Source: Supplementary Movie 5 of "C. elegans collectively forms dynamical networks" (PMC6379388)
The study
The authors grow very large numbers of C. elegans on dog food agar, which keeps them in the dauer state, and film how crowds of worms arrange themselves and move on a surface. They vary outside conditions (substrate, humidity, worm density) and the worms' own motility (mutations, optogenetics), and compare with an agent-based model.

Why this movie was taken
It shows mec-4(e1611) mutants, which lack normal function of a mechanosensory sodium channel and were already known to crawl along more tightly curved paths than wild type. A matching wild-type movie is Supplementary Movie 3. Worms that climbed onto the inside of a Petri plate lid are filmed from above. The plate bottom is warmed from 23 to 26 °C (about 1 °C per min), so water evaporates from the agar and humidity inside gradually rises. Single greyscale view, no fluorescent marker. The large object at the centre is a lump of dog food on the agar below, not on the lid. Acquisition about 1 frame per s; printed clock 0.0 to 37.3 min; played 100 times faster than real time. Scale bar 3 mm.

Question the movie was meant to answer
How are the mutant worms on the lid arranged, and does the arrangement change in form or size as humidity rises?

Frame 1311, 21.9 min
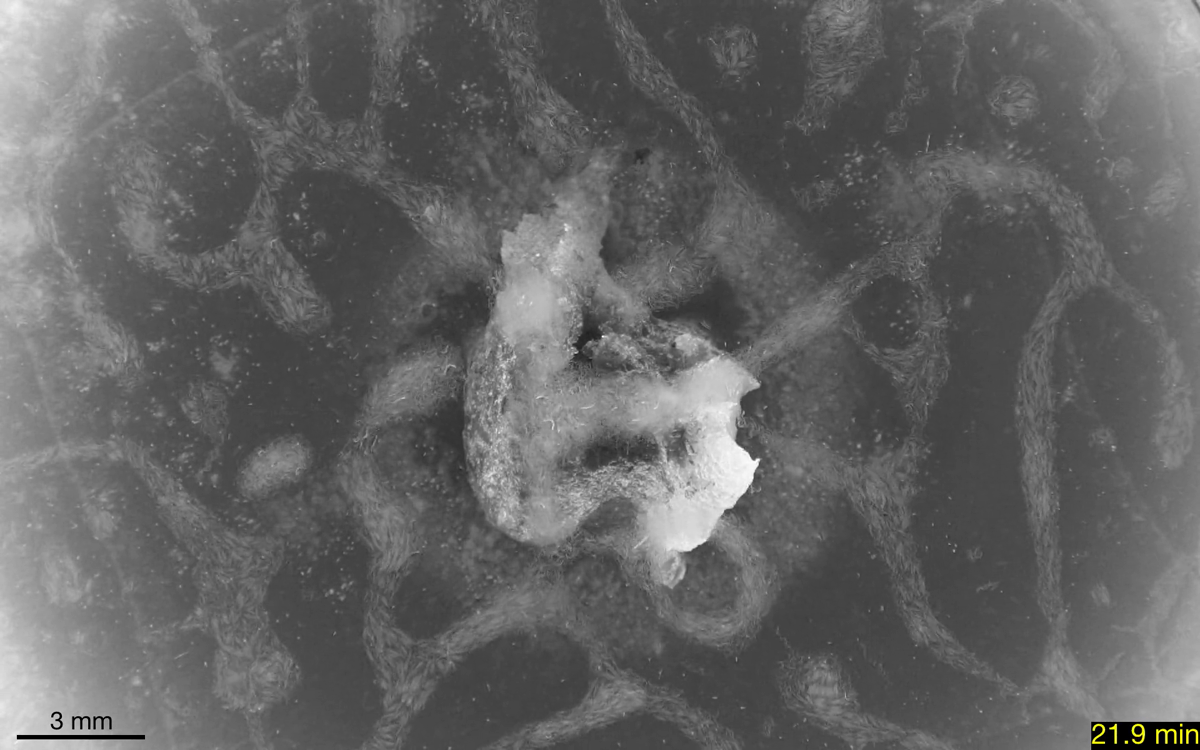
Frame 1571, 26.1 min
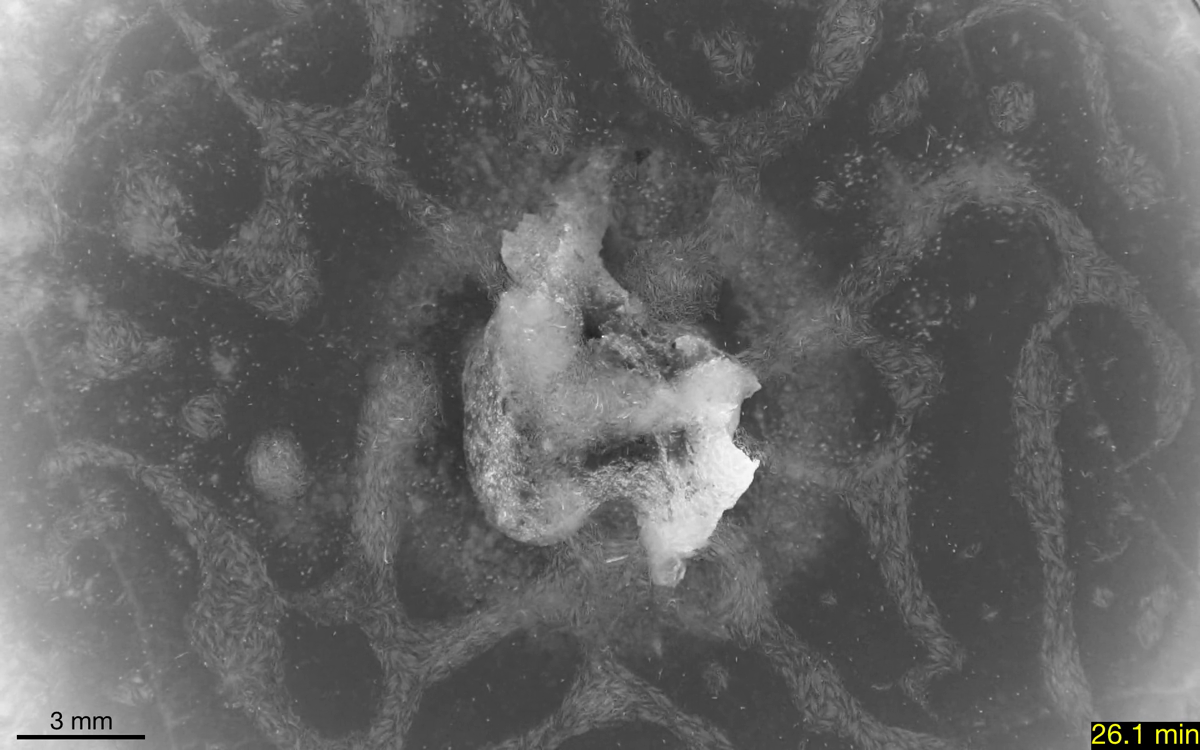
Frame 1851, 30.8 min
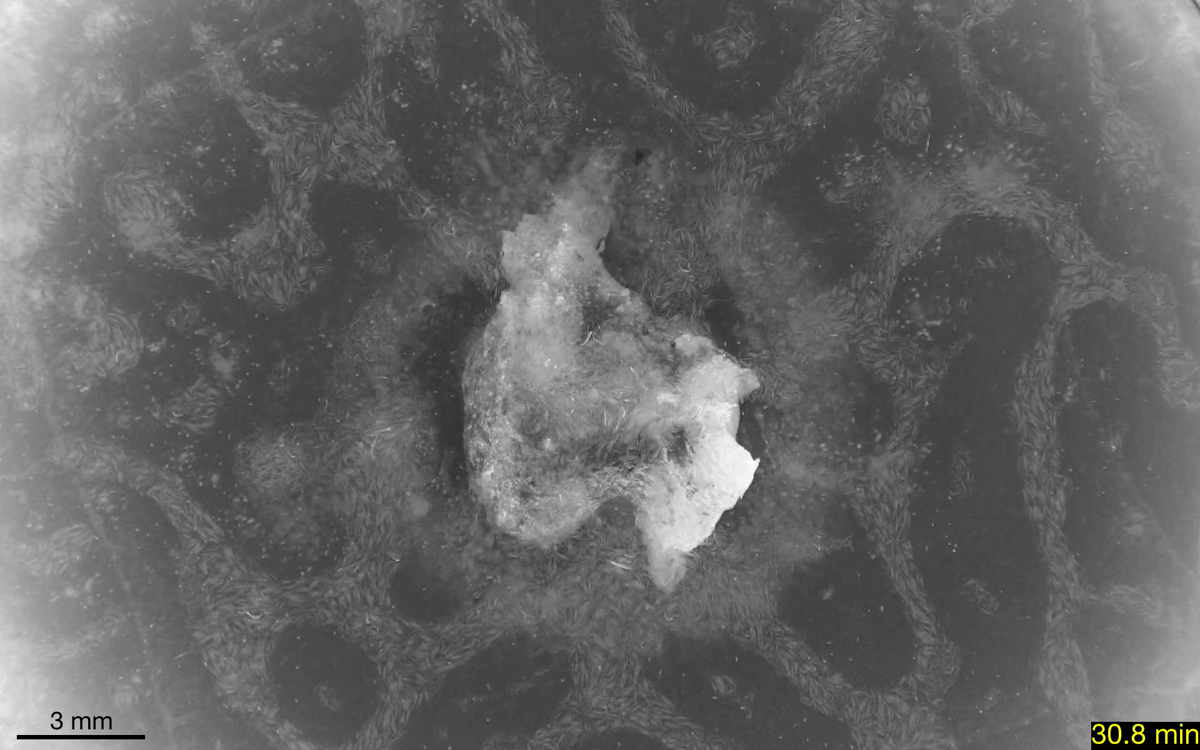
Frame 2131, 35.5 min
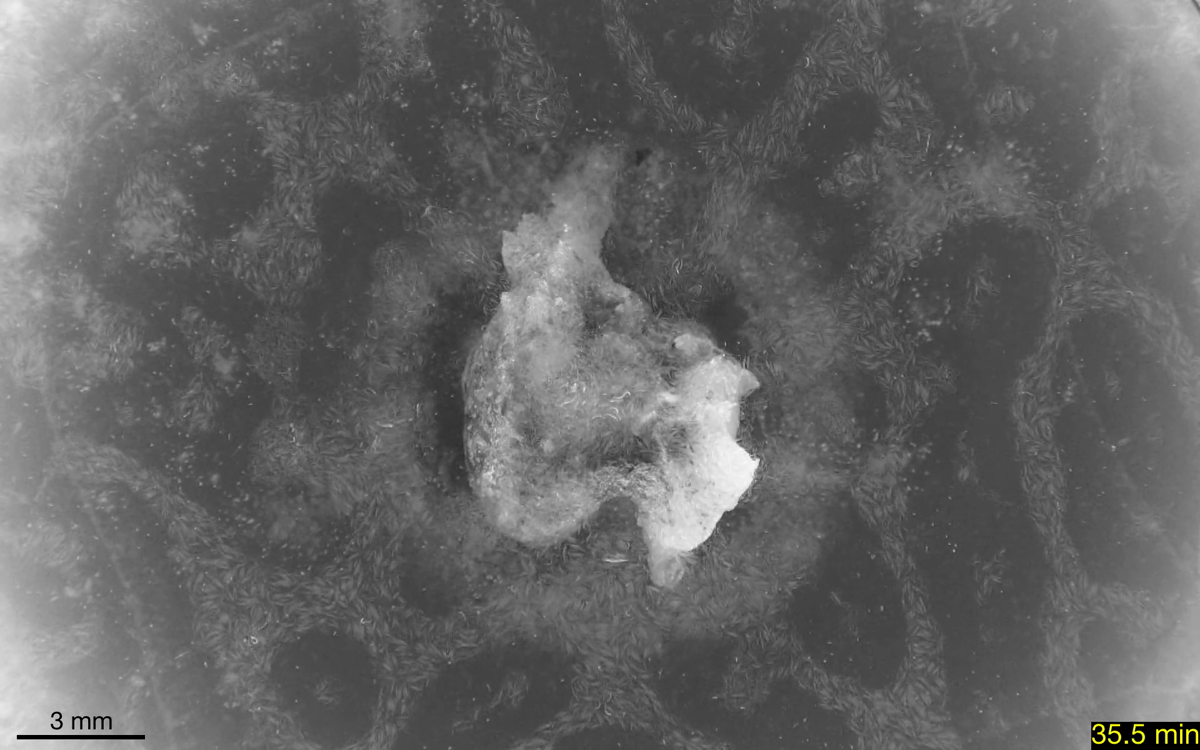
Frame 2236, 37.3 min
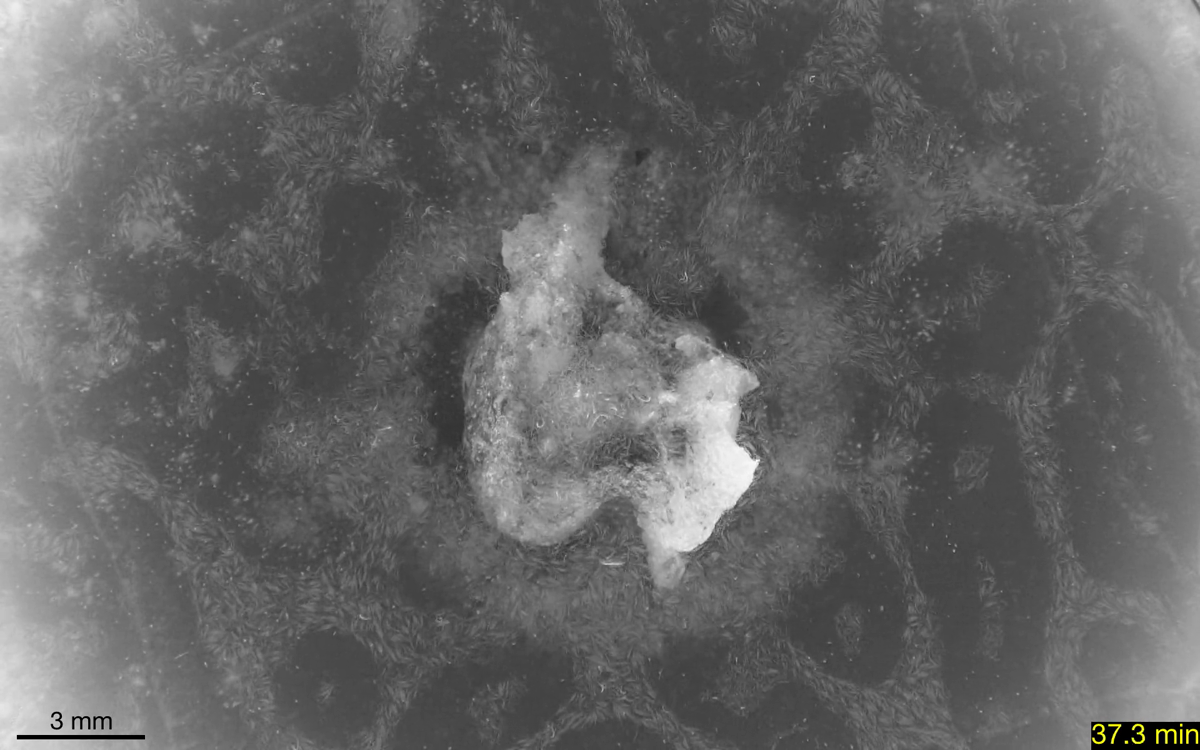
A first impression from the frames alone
Late loss of alignment around the food while outer bundles remain ordered. From about 28 min worms near the food spread into a loose sheet with mixed orientations, yet several millimetres away bundles keep their streaked alignment and large empty gaps. If moisture simply strengthened attraction, more compaction would be expected. The reversal suggests an optimum: enough water makes menisci that pull worms together, but too thick a film floods the menisci and removes the pull. Arrival of worms from the food, or piles flattening to one layer, are alternatives. The crowd thus appears able to pass from network to bundle to sheet under a cue that should be changing in one direction.

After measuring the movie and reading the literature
Wet worm bundles flatten into loose sheets
Late in this movie of worms on a dampening lid, thick ropes near the food spread into broader, thinner sheets with more mixed worm directions, though the loss of order is modest and the outer worms change too.

The cause of this event cannot be tested in these files: no film thickness, local humidity, drying or constant-humidity control exists. What can be tested is whether bundles spread and lose order.

They spread. Near the food in mec-4, worm-covered area rises from 44.7 to 55.5 mm2 between 22 and 36 min, while brightness per area falls from 19.0 to 11.6. Wild type also ends with broad sheets round the food, so sheets occur in 2 of 2 movies with a food lump, one per genotype, and need no mec-4 mutation. In a third movie aggregates round out into discs, judged by eye.

Loss of order is real but smaller and less local than described. From 22.6 to 34.4 min alignment near food falls from 0.50 to 0.38 (shuffled worms: 0.16-0.24), also within width-matched bins, where far worms change little; that supports the first reader. But from 16.7 min, near (0.45 to 0.39) and far (0.51 to 0.43) fall alike, one of two near-food regions shows no net loss, and the final intervals overlap. The right-hand bundle is the exceptional case that stays ordered until about 34 min. Wild-type order drops overall but is noisy. Strong blur could mimic the near value; late worms look sharp, but sharpness was not measured.

The simplest account is that more water lets piles flatten into thinner rafts with less forced alignment (about 60%). Weakened attraction is not excluded. Full loss of pull fits poorly because gaps stay nearly empty. Other measurements complicate the picture: the mutant's near-food brightness sum was already falling before spreading, and in wild type that sum rises while the far sum falls, so worms also gather there. Slowing late in mec-4 is not repeated in wild type.

The paper's text does not discuss the sheets. Fig. 2b stops at 17.4 min; Supplementary Fig. 2 pictures a broad sheet with round holes in another mec-4 allele; a reviewer proposed condensed water channels. The nearest paper I opened is thus the source itself. What is left is the measured thinning and modest order loss, and the mismatch with a model that ends in compact dots. I rate it a modest, largely expected effect.

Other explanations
1) Flooded menisci or non-monotonic attraction (the reader's form). For: loosening and order loss as humidity should rise; at equal late brightness near and far (11.6, 11.7) near Q is slightly lower (0.39, 0.43); after 22 min width-matched loss is larger near. Against: confinement persists. No thickness data. 20%, and may coexist with the best explanation.
2) Worms arriving or gathering near food. mec-4: summed excess fell, so not needed, but layered worms under-report and the sum was drifting, so not excluded. Wild type: near sum 1459 (30.0 min) to 2367 (41.7 min), far 1235 to 873, so it contributes there. 10% as main cause in mec-4.
3) Blur from condensation. Blur of 2 px reproduces the near value but would also bring far to 0.34, whereas far measured 0.43; local blur near food is not excluded by measurement, only by eye. 5%.
4) Geometry: wide areas and junctions score lower than straight bundles. Contributes; loss persists within width bins near food, little far.
5) Slowing. mec-4 lag-4-s texture correlation 0.52 to 0.70 near and 0.50 to 0.65 far from 22.4 min, but it was 0.60 at 13.3 min; wild type shows no trend (0.35-0.64). Not a consistent cause.
6) Local heat or moisture near the food: untestable here.

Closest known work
Nearest, opened: PMC6379388, the source. Same cue and movie; pictures the flattened state in Supplementary Fig. 2 and reports bundles turning to aggregates. Left as new: a measured late thinning and modest order loss near food, and the mismatch with the model's compact dots.
PMC7202895 (opened at passages): capillary meniscus (citing Gart 2011, Rabets 2014) and oxygen-dependent swarming; no humidity-driven bundle-to-sheet change in the passages read.
PMC12665682 (opened at passages): review of the source's model; no sheet phase in the passages read.
PMC12757804 (opened at passages): stable webs on secreted material, different mechanism.
PMC6522220 (listing only): aggregation and swarming.
Gart 2011, on nematodes and menisci, not opened; it may cover water-depth dependence.

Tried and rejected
Raw-texture mask was swamped by static debris; replaced by temporal variation. The wild-type fixed-threshold mask was unstable (near coverage 0.53-0.83), so wild-type Q is weak evidence and area was taken from brightness; the background there is a temporal minimum, which under-reports always-covered places. Blur, noise and shuffle tests were run. Not done: single-worm orientation, a sharpness measure, fringe search, order in Movie 4 or Supplementary Fig. 2. Literature searches were made; several returned nothing relevant.

